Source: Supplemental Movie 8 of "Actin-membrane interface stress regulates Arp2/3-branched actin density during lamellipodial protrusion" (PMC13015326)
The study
The authors use mouse fibroblasts with endogenously tagged Arp2/3 complex, which nucleates branched actin, to test how the substrate and mechanical conditions affect branched actin in cell protrusions. The cells cannot make their own fibronectin, because Fn1 is disrupted.

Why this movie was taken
It is a long-term recording made to compare Arp2/3 distribution with the cell's projected area over time after plating. One fibroblast sits on glass coated with fibronectin, which engages integrins; a companion movie shows a cell on poly-L-lysine. The file order leaves some doubt about which of the two this is; fibronectin is the more likely. No drug is listed. The single grey channel is ARPC2-mScarlet, an Arp2/3 subunit tagged at its own gene; brighter means more Arp2/3. Confocal imaging, single panel. The printed clock, read as minutes:seconds, runs from 00:00 to 70:30, with about 1.5 min between distinct frames. Scale bar 10 µm.

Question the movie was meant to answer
How do the cell's outline and area and the distribution of Arp2/3 behave over time on this substrate, and is there any relation between them?

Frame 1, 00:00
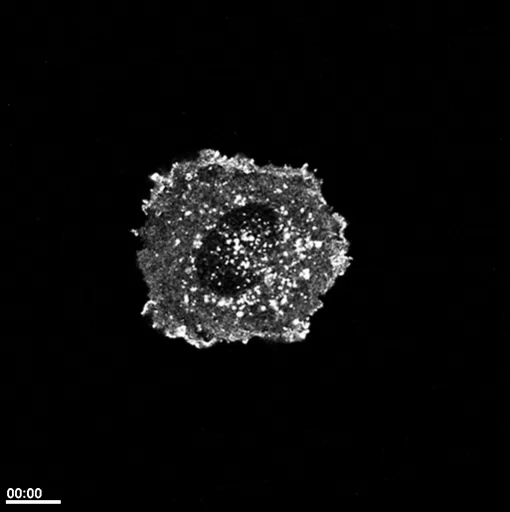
This fibroblast has already attached and spread into a roughly isotropic disc, about 35-40 µm across. It carries ruffle-like lobes around most of its perimeter and no single front, so it is not yet polarised. ARPC2-mScarlet reports the Arp2/3 complex, which, when switched on by WAVE downstream of Rac, starts new actin filaments as branches on existing ones. In lamellipodia, those branches grow against the membrane and drive it outward, while integrins bound to fibronectin hold the gains and signal back to Rac.

Here Arp2/3 is enriched in a ragged, discontinuous rim of short lobes, separated by stretches with little enrichment, so branched actin is probably being nucleated in patches. The cytoplasm carries a diffuse pool, and the nucleus is probably the dark, kidney-shaped region that largely excludes it, indented by a cluster of bright puncta. These puncta, around and over the nucleus, are probably endosomes or other vesicles bearing branched actin, where WASH typically recruits Arp2/3 (PMC8047104), though some could be autofluorescent lysosomes.

Because the cell cannot make fibronectin, its integrin adhesion depends largely on what coats the glass, most likely fibronectin here. The test is whether the Arp2/3 rim persists, fades or reorganises as projected area changes; one frame cannot show whether the edge is advancing.

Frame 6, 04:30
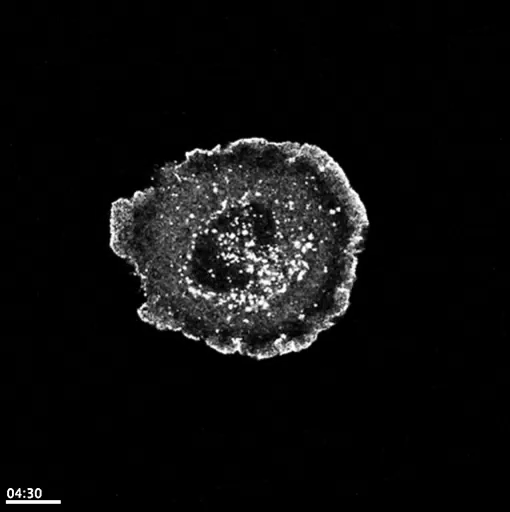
The cell has switched from patchy ruffling to sustained lamellipodial spreading, gaining nearly a third in projected area. Almost all of that gain comes after the first 1.5 min, during which the ruffles formed and folded with little net advance. Separate ARPC2-rich lobes then broadened and joined into a nearly continuous band, a few micrometres deep, along one side. Opposite it, a separate lobe advanced about 4 µm in the last 1.5 min, flanked by weakly enriched, lagging edge. Neighbouring zones of Rac–WAVE activity probably merged, with new integrin adhesions letting branched actin push the membrane outward instead of folding back as ruffles.

Behind the band, ARPC2 falls below the level of the inner cytoplasm. Arp2/3 probably leaves as branches disassemble, giving way to a lamella, though thinner cytoplasm would also look dark. Growth and Arp2/3 enrichment rise together here, but that alone does not show which drives which.

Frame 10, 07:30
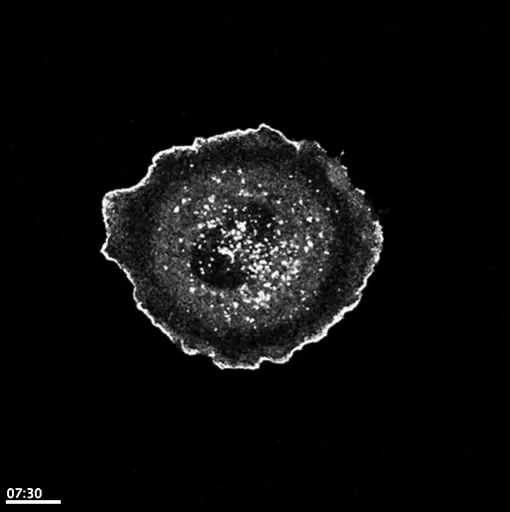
The cell keeps spreading, gaining about 15 per cent in area, while its branched-actin machinery condenses at the margin. The few-micrometre-deep ARPC2 bands shrink to a sharper, brighter line, mostly under a micrometre wide. Lagging stretches on either side of the earlier isolated lobe advance and largely fill in, so protrusion is now shared around most of the perimeter. Arp2/3 is probably activated close to the membrane and lost from the network sooner as actin flows inward, though a steeper or slightly folded edge could also look thin and bright.

The ARPC2-poor zone now encircles the cell, consistent with a lamella forming all round. One sector breaks the pattern: it loses its sharp rim, keeps only a diffuse patch and draws back about 2 µm after 06:00, leaving a thin spike, possibly a retraction fibre, near its former corner. Locally, then, a concentrated Arp2/3 edge goes with holding or gaining ground, but area is growing without a broader Arp2/3 band.

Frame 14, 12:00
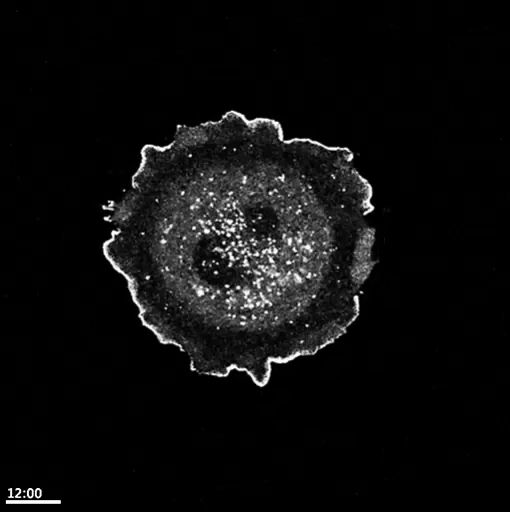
The cell's net spreading slows to less than half its earlier pace: area rises about 8 per cent as the outline becomes rounder, while the edge switches between protrusion and retraction. The sector that was drawing back re-forms a sharp ARPC2 rim by 10:30 and regains about 3 µm. Its rimless neighbour takes over the retracting state, so retraction passes sideways along the margin with renewed protrusion behind it. The shared protrusion noted at 07:30 was therefore temporary.

The once-advanced lobe on the opposite side follows the same sequence. Its rim breaks up by 09:00, leaving a diffuse ARPC2 patch that then withdraws, with bright strands outside it that are probably retraction fibres. At this lobe rim loss comes before the withdrawal; beside the recovering sector much of the withdrawal falls within the same 1.5 min as rim loss, so the order cannot be told there. Both fit Arp2/3 no longer being activated locally at the membrane. The patches may hold Arp2/3 released from a collapsing network, or simply thicker, lifted cytoplasm. Thus total area grows slowly while Arp2/3 keeps redistributing, and the link between them looks local.

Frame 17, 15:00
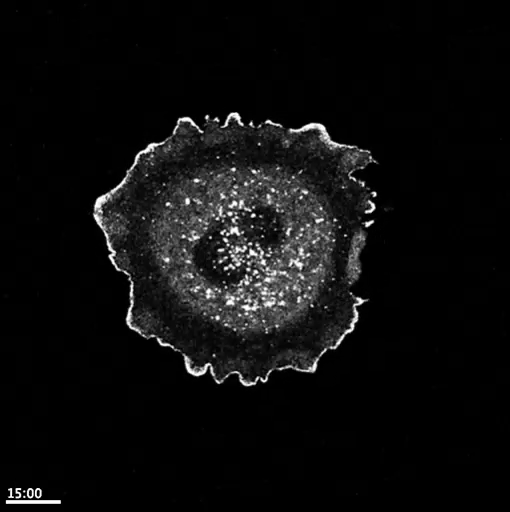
The fibroblast now trades area between sectors while still spreading slowly: projected area rises by about 6 per cent as the outline becomes more angular and scalloped. The retracted sector that had bright strands recovers in order. By 13:30 its diffuse ARPC2 patch fades and a thin rim returns; by 15:00 a pointed lobe with the cell's thickest rim, about 1-2 µm, has advanced roughly 2-3 µm and filled in around the strands. Rac-WAVE signalling has probably switched back on there, perhaps helped by adhesions left along the strands. They lengthened outward before the lobe caught up, so they were probably not just passive retraction fibres, as I had suggested.

On the opposite side, the rimless patch keeps withdrawing, by about 2 µm, and the neighbouring rim breaks into curled fragments as the retracting state spreads sideways. Another stretch of margin also breaks into small ARPC2 lobes separated by gaps. Recovery supports the local link in both directions: rim and advance return together. Losses of this kind offset part of the gain elsewhere and help explain the slower spreading; myosin contraction or membrane tension may contribute, but neither is measured here.

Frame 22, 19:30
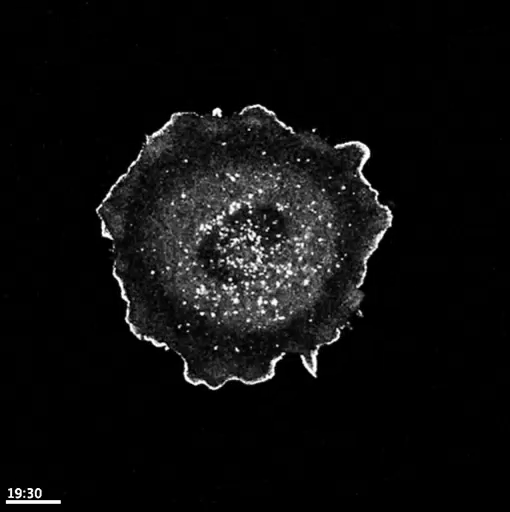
The cell restarts protrusion in its most retracted sector, and its projected area edges up by several per cent. Curled ARPC2 fragments beside the rimless patch become small outward lobes by 16:30, while the patch is still withdrawing. By 18:00 the patch is replaced by a wavy rim joined to them, and by 19:30 that stretch has filled in and advanced about 3-5 µm. The fragments I read at 15:00 as rim break-up were therefore also seeds of recovery, probably local sites of renewed Rac-WAVE activation.

Retraction now occupies both flanks. On each, a rim gives way to a diffuse ARPC2 patch and the edge falls back; the flank nearer the earlier scalloped margin leaves a strand that becomes an ARPC2-rich spike by 19:30. Such paired sideways spread fits an excitable edge with local, delayed inhibition, though adhesion loss or contraction could also produce it. Elsewhere, small lobes fuse into a continuous rim by 18:00, then a gap reopens. Area again follows the balance between sectors.

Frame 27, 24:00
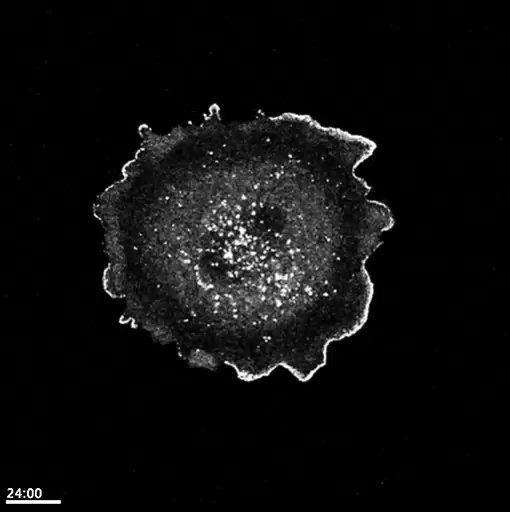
The cell's spreading nearly stops, with area up only about 1 per cent, while protrusion becomes lopsided: one half of the perimeter rebuilds branched actin as the other loses it. On the half with the earlier spike, the ARPC2-rich spike broadens into a pointed lobe by 21:00. Curled fragments beside it join into a continuous rim by 22:30, and this flank then advances about 2 µm into a smooth lobe. Farther round, a gap between two lobes also closes and fills in. Local Rac-WAVE sites have probably spread and merged, so the spike acted as a seed of protrusion rather than a passive remnant.

Across the cell, the once-continuous rim thins after 21:00 and by 24:00 is mostly small curled lobes and diffuse ARPC2 patches. Part of that edge has barely moved, while a neighbouring stretch has already withdrawn about 3 µm, so here rim loss can come before retraction. Rim coverage of the whole edge is at its lowest so far around 22:30, just when area briefly falls. This could be early polarisation, but earlier sectors recovered, so it may be another turn of the same cycle.

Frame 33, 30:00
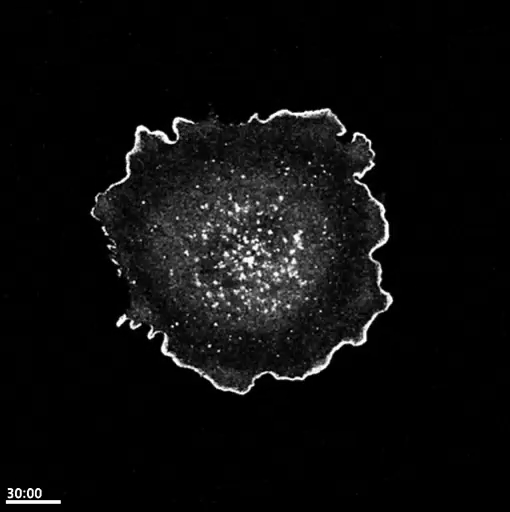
The fibroblast has gone through another protrusion cycle, not polarised: most of the side that was losing its rim has rebuilt it, while the opposite side keeps its own. Projected area rises by several per cent. Beside the diffuse ARPC2 patch at the lower flank, a short rim reappears by 25:30, joins neighbouring rim by 27:00 and becomes a continuous edge that advances about 2-3 µm, filling in notches farther round. Branched-actin nucleation has probably spread sideways from surviving Rac-WAVE sites.

The cycle can be quick. One lobe on the opposite side is reduced to a diffuse patch at 25:30, yet that edge has a sharp rim again by 27:00. Another stretch rebuilds its rim around a spike, forms a pointed lobe by 28:30, then falls back with faint strands outside it. The remaining retracting flank is rimless at 28:30 but carries short ARPC2-rich fragments at 30:00, possible seeds of recovery.

Greater rim coverage now accompanies area gain, although timing alone cannot show cause.

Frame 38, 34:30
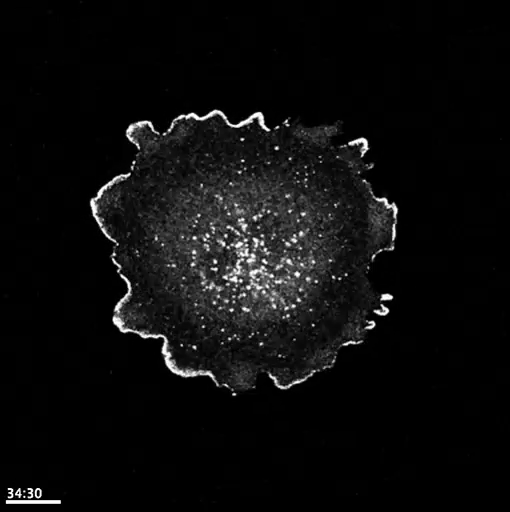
The fibroblast swaps active sides again, with its area steady and an outline divided more clearly into lobes and notches. The ARPC2-rich fragments on the retracting flank did prove to be seeds: by 31:30 they form a continuous, outward-bowed rim. By 33:00 the neighbouring spikes have been absorbed into a pointed lobe, filling in about 2-3 µm of edge. Local Rac-WAVE sites have probably spread and fused.

Meanwhile the opposite margin loses its rim in several places. One stretch becomes a diffuse ARPC2 patch at 31:30, then falls back about 3-4 µm, with curled ARPC2 fragments outside it by 34:30. Between retracting neighbours, one lobe keeps its rim and advances about 2 µm, so control is local even within a failing side.

Rim loss does not commit an edge to lasting withdrawal: a lobe on the recovering flank turns diffuse at 31:30 but regains a sharp rim by 33:00 and then broadens. Local rim loss therefore looks reversible, while gains and losses elsewhere nearly cancel in total area.

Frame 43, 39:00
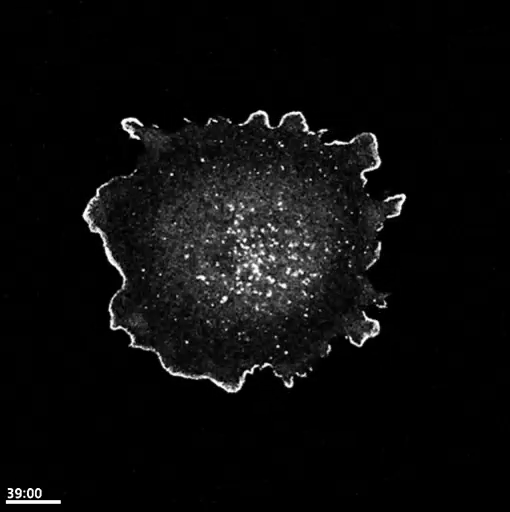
The cell holds most of its branched actin along one half of the perimeter while the rest breaks into narrow lobes, so projected area stays roughly steady or dips slightly. On the recovered flank, a beaded gap between two lobes becomes continuous ARPC2 rim by 36:00, the leading lobe gains about 1-1.5 µm, and the neighbouring rimless patch regains a rim as a pointed lobe by 39:00. Rac-WAVE activity has probably spread sideways again.

Across the cell, one smooth rim thins at 36:00, is fragmentary by 37:30 and has since drawn back only slightly. Beside it, a spike at 37:30 becomes a rounded lobe by 39:00, again a seed of protrusion. One broad lobe withdraws at its flanks while its ARPC2-rich tip creeps outward about 1-2 µm, probably still anchored by adhesions.

A bright Arp2/3 tip can therefore advance while its sector loses ground: area seems to depend on how much of the edge carries a rim, not just local brightness. The asymmetry could be early polarisation, but previous ones reversed.

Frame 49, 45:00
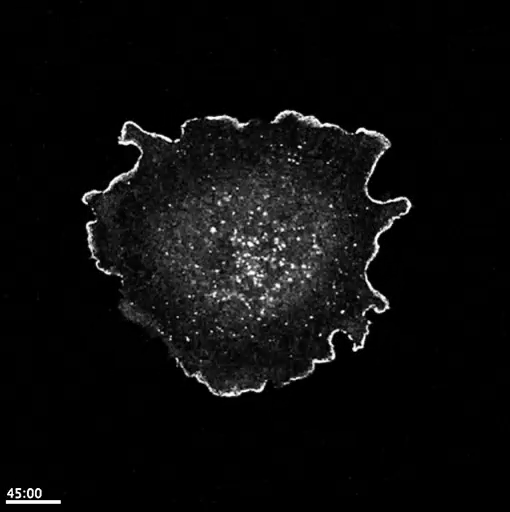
The cell reverses its asymmetry again, so the lopsided rim at 39:00 was not lasting polarisation. Along the fragmentary upper edge, ARPC2-rich pieces join into lobes from 40:30, and the notch beside the upper-right lobe fills in by about 2 µm, although a gap reopens farther along by 45:00. On the narrow-lobed flank, a continuous rim links the spikes by 43:30, consistent with sideways spread of Rac-WAVE activity. Yet it forms concave arcs with little net advance, probably slung between adhesive tips under cortical tension.

At the lower left, the rim breaks up around 42:00 into a diffuse ARPC2 patch, and by 45:00 the edge has withdrawn about 4-5 µm. Just above, a rim-bearing hollow fills in by about 3 µm, while a nearby rimmed shoulder falls back about 2 µm.

Arp2/3 enrichment therefore accompanies most protrusion but does not guarantee it. Rim coverage rises from roughly three quarters to four fifths of the whole edge, while area gains only about 2 per cent, so coverage alone does not set area.

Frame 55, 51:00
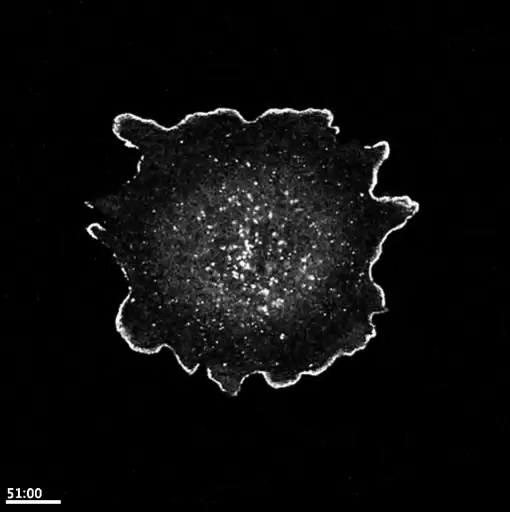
The cell lets retraction spread both ways from the lower-left patch while protrusion restarts in the middle. A short ARPC2 rim appears beside that patch by 46:30, becomes a rounded lobe by 48:00 and fills in about 3-4 µm by 51:00. Above it, the newly filled hollow's rim fragments at 46:30 and the edge withdraws up to about 4 µm. The next spike keeps its rim until 48:00, then turns diffuse by 49:30, leaving ARPC2-bearing remnants. Below, the bottom rim also breaks up, leaving a spike between notches. The upward front of failure covers roughly 20 µm of margin in about 4.5 min, again fitting an excitable edge with delayed inhibition, though spreading adhesion loss or contraction would look similar.

Elsewhere, the upper rim closes its gaps by 46:30 and then advances modestly, while a rimless gap opens at its right shoulder. The lower-right notch fills, yet the rimmed concave right arcs barely advance, supporting restraint by tension. Gains only just outweigh losses: area rises about 2 per cent despite this large redistribution.

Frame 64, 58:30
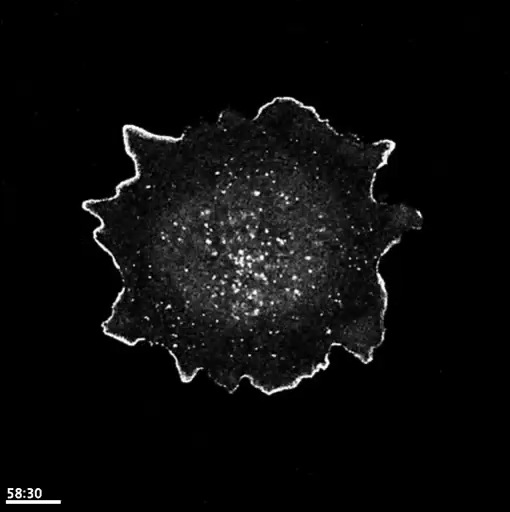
The cell carries the failure front from its left flank onto its upper margin, with recovery close behind. The upper-left lobe loses its rim by 52:30 and collapses to a faint strand by 54:00. To its right, the smooth upper rim breaks into small lobes by 54:00, and these turn diffuse in sequence from 57:00. By 58:30 at least 10 µm of this edge is almost rimless and has drawn back roughly 2-3 µm. The front has moved steadily in one direction, so this is probably the wave that began at the lower left rather than a fresh collapse.

Behind this front, ARPC2 returns first at the strand's tip and in fragments. These join into a continuous rim by 58:30, and a pointed lobe fills in around the old strand. Surviving adhesions at such tips probably help restart Rac-WAVE activity. Again the rimmed hollows between tips advance little, consistent with tension.

The upper-right shoulder closes its gap by 54:00, then loses its rim by 57:00. The right-hand spike becomes a rimless patch with ARPC2 left mainly at its tip. Area still creeps up, by about 2 per cent, because small advances elsewhere outweigh these losses.

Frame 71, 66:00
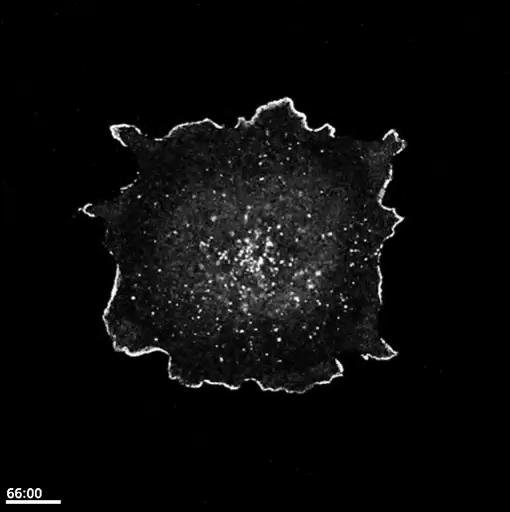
The cell carries the failure wave on along its upper margin, and recovery follows the same path. The top lobe's rim breaks up by 60:00 and shrinks to a rimless patch by 61:30. Meanwhile ARPC2 spreads from the upper-left lobe across the edge lost earlier, reaching the top lobe by 64:30 and rebuilding it as a point by 66:00. From the lower left at 42:00 the front has now passed over the left flank and top, about 70 µm of margin by 63:00, or roughly 3 µm per minute. This moving gap-then-rim order fits an excitable Rac-WAVE edge, though adhesion turnover or a travelling zone of contraction could contribute.

The right-hand spike withdraws about 5 µm by 63:00, then re-forms rimmed lobes and regains about 2 µm. Along the bottom, the rim is continuous by 60:00 and notches fill in by about 2 µm, so tension does not restrain every rimmed hollow, as my recent notes might suggest.

Even a strong rim is short-lived: the left spike grows into a broad ARPC2-rich lobe by 63:00, but by 64:30 keeps enrichment mainly at its tip. The upper-left and lower-right corners also narrow. Area creeps up by only about 1 per cent; branched actin keeps cycling without polarity.

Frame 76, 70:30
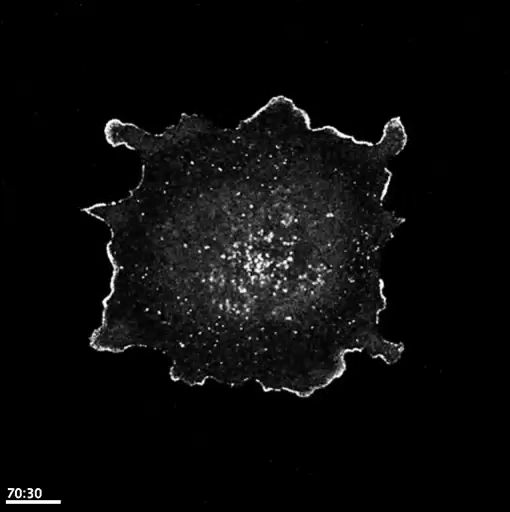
The cell continues its excitable cycle with only slow net spreading, and a strong Arp2/3 burst again precedes failure. The upper-left edge swells by 69:00 into a lobe with a rim about 1-2 µm deep, but by 70:30 it is a ragged, diffuse ARPC2 patch. Such quick reversal suits delayed inhibition of Rac-WAVE, though sudden adhesion loss could look alike.

Recovery runs elsewhere. Fragments join from the top lobe to the upper-right corner by 69:00, and rim returns to both flanks of the left spike. The lower-left corner advances about 3 µm, while the right-hand lobe loses its rim and shrinks to a pointed remnant. Both upper corners now end in ARPC2-rich knobs on narrow necks, probably held by adhesive tips while tension keeps the hollows between them concave. The lower-right corner forms such a knob by 67:30 but has lost most of its rim by 70:30, without yet collapsing.

Area rises about 2 per cent, even as the outline becomes its most indented and rim coverage falls to its lowest. Over the recording, Arp2/3 concentrated at the edge as the cell spread fast; later, rim tracked local edge movement better than total area, which kept creeping upward.

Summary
This fibroblast spreads through Arp2/3-driven protrusion, then keeps its edge active without polarising. Arp2/3 builds branched actin that pushes the membrane outward. Integrin adhesion, probably to fibronectin, would hold the gains, while tension would limit them; neither was imaged. At 00:00 the cell is a ragged disc with patchy ARPC2 ruffles and abundant cytoplasmic signal. By 04:30 the patches have merged into bands, and by 07:30 these have condensed into a thin, bright rim outside an ARPC2-poor zone. Spreading is fastest at 01:30-07:30 and then slows in steps, because protrusion roughly halves while retraction rises about fourfold, but it never quite stops.

The edge then cycles. Rim breaks into a diffuse patch, the membrane usually withdraws, and ARPC2 fragments or spikes often seed a new rim. The clearest failure wave starts at the lower left at 42:00 and travels over the left flank and top by 63:00, about 70 µm at roughly 3 µm per minute, with recovery behind it. Lopsided states at 24:00 and 39:00 reverse. By 70:30 narrow-necked corners separate concave edges, and rim covers the smallest share of the perimeter so far, about six tenths.

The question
The movie answers this partly. Projected area doubles, from about 1160 to 2420 µm²: up 70 per cent by 15:00, a further 12 per cent by 30:00, and 10 per cent more by 70:30. There is a slow creep rather than a plateau. Fast-then-slow spreading is known in other fibroblasts (PMC6310885). The outline changes from disc to lobed, then cornered. ARPC2 moves from patchy ruffles and a strong cytoplasmic signal to a thin, discontinuous rim. The two change together during early spreading; after 30:00 area shows no firm relation to how much of the edge carries rim. The clearer link is local: rim goes with advance and its loss with withdrawal. Most of that movement falls within the same 1.5 min step as the change in rim, so which comes first is mostly unresolved. In other fibroblasts on fibronectin single protrusion or retraction phases last about half a minute (PMC4167701), so these frames show only the slower pattern.

The study's poly-L-lysine companion also forms a thin rim while spreading, but it later loses area, polarises and carries Arp2/3 in broad, shallow bands. Its short fibronectin movie shows the same thin rim and diffuse retracting patches as here. That supports fibronectin, but one cell cannot establish causation or a fibronectin effect.

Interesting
1. The cell loses and regains rim in waves moving along the margin. This suggests an excitable Rac-WAVE edge with delayed inhibition, spreading adhesion turnover, or a wave of contraction, since Rho activity in endothelial and other cells is excitable and marks retractions (PMC11378911). In the study's WAVE1 movie on fibronectin, WAVE1 lies on the ARPC2 rim, which supports WAVE as the activator. The pattern is fairly certain, the mechanism not. Image ARPC2 with WAVE, Rac or Rho reporters and paxillin, activate Rac locally, and sample every few seconds.

2. The cell keeps ARPC2-rich knobs at narrow-necked corners, while several rimmed hollows stay concave (51:00, 70:30). Adhesive tips may resist cortical tension. I am moderately sure of the geometry, less of the cause. Image paxillin and myosin II, inhibit myosin, or confine adhesion to micropatterned fibronectin.

3. The cytoplasmic ARPC2 signal dims by about a third between 13:30 and 30:00 and by half at 70:30. The nuclear shadow, kidney-shaped and then two-lobed, fades by 30:00, while the rim holds its brightness until 30:00 and then declines less. Puncta stay similar in number and scatter outward rather than cluster. Arp2/3 could be moving to the edge, but cell flattening, focus drift or bleaching is as likely. Confidence is low. Use z-stacks with a volume marker, bleaching controls, and WASH and lysosome markers for the puncta.

